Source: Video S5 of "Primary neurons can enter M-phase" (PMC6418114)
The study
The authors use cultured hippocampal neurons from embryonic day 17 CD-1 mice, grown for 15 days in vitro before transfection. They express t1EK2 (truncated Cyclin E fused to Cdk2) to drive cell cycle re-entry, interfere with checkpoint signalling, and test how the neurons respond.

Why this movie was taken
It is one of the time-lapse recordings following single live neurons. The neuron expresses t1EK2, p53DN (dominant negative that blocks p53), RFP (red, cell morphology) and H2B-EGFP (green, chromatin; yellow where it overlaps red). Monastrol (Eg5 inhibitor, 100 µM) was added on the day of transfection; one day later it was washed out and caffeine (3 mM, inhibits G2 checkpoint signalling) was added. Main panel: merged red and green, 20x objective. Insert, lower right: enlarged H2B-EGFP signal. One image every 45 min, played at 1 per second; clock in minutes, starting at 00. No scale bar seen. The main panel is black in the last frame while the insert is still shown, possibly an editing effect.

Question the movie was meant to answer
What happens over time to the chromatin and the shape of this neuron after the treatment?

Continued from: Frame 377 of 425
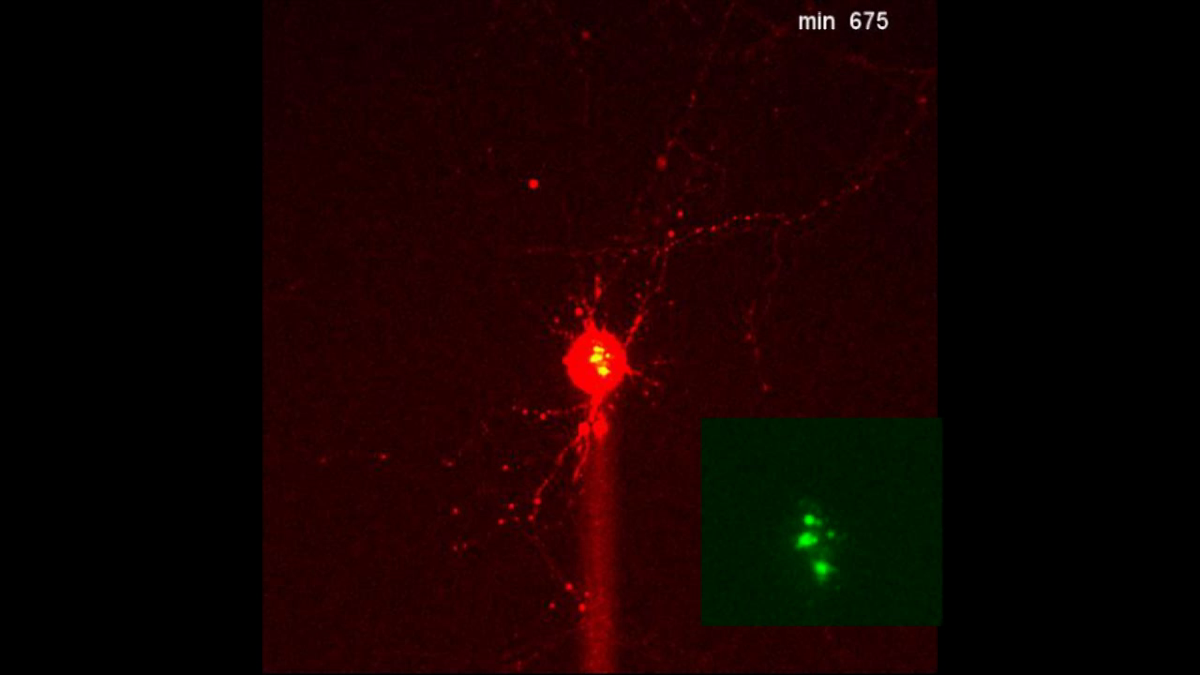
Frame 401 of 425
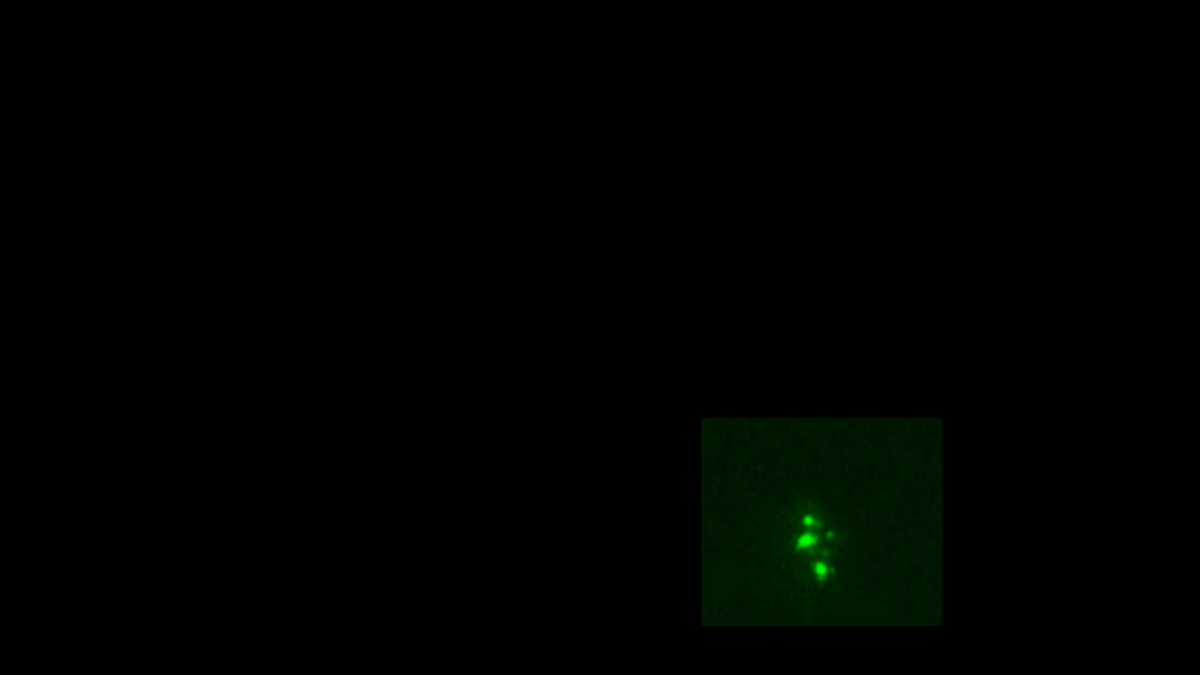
The neuron's chromatin stays locked in its late death state, with no sign of recovery. H2B-EGFP still marks the same few dense, unequal clumps in the same arrangement. The lowest looks slightly more compact, and a small piece between it and the middle clump is easier to see, but a slight focus change could do both. If this image follows one 45-minute interval later, as the sequence suggests although no clock is shown, the clumps have lasted about six hours since minute 360 without decondensing. That is expected of dead chromatin, but it does not exclude micronuclei by itself, because other neurons of this study that segregated their chromatin also kept it compact for hours. Most of the histone stays in the clumps, with only a faint haze around them, so the chromatin has not dispersed, though H2B cannot tell whether its DNA is being cut.

The RFP view is blank, probably an editing effect, so its loss does not mean the soma lysed. Whether the membrane still holds, or the beaded arbor broke down further, cannot be judged here. The neuron entered mitosis, showed no successful chromosome segregation, and then most likely died despite p53DN.

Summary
Mature neurons normally stay out of the cell cycle. Here t1EK2 should push the neuron into DNA replication, p53DN should blunt p53-driven arrest or death, and caffeine should relieve the G2 checkpoint that restrains Cdk1. Through minute 225 the neuron keeps a round interphase nucleus, while dendrites above the soma shorten from the first 45 minutes and a long side dendrite from about minute 90. By 270 its chromatin forms a ragged cluster with jutting arms, most likely condensed chromosomes after nuclear envelope breakdown. They remain unaligned at 315, and by 360 they have become separate, unequal clumps with tiny dots around them; one paler clump compacts by 450. The soma swells to about 1.5 times its projected area between 360 and 405, and by 450 it is nearly spherical and the arbor is beaded, probably as the cytoskeleton fails. Through 675 the clumps stay dense, some thin links between beads persist, and the soma holds RFP and stays swollen. The last image, without a clock, shows the same clumps. The neuron most likely entered mitosis, failed to segregate its chromosomes and died despite p53DN.

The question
The movie answers partly. The sequence is clear for this one neuron: an intact interphase nucleus (frames 1 to 101), condensed, scattered chromatin (frame 151), unequal clumps (frame 201), then soma swelling and dendrite beading (frame 251), with no recovery through frame 377. The chromatin persists almost unchanged in frame 401, where cell shape cannot be seen. No image shows a metaphase plate, two equal chromatin groups or cytokinesis, but a brief faulty anaphase could fit between images. Death is strongly suggested; apoptosis is not proven, and a soma that swells and does not shrink argues against a classical form. In another neuron of the study given the same treatment (Video S4), the arbor beads while the nucleus is still in interphase and the nucleus shrinks hours later, so arbor collapse does not require mitosis; here the chromatin changed first. Without untreated controls, the movie cannot show whether caffeine triggered mitotic entry or whether caffeine, monastrol or t1EK2 caused death.

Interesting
The neuron keeps its main dendrites at 270 and 315, when its chromosomes look condensed, and rounds only after they fragment. Neuronal microtubules or adhesion may resist mitotic rounding and spindle assembly. I am fairly confident of the order, not the cause. Imaging tubulin and actin with H2B every few minutes would test it.

The chromatin at 360 includes tiny dots, dense clumps and one paler clump. Caffeine may have forced incompletely replicated chromosomes into mitosis, breaking them, caspases may have cut the DNA during mitotic arrest, or a micronucleus may have begun to form. My confidence is low. EdU, γH2AX, lamin and centromere staining, with and without a caspase inhibitor, could separate these.

Several dendrites shorten before chromosomes condense, while one thin process keeps extending its bulbed tip until about 315. The shortening outlasts the focus drift, so I am fairly confident it is real. It could reflect rising Cdk activity, or caffeine releasing calcium through ryanodine receptors, independent of the cell cycle; my confidence in either cause is low. Z-stacks of caffeine-treated neurons lacking t1EK2, plus Cdk1 inhibition in t1EK2 neurons, would test this.

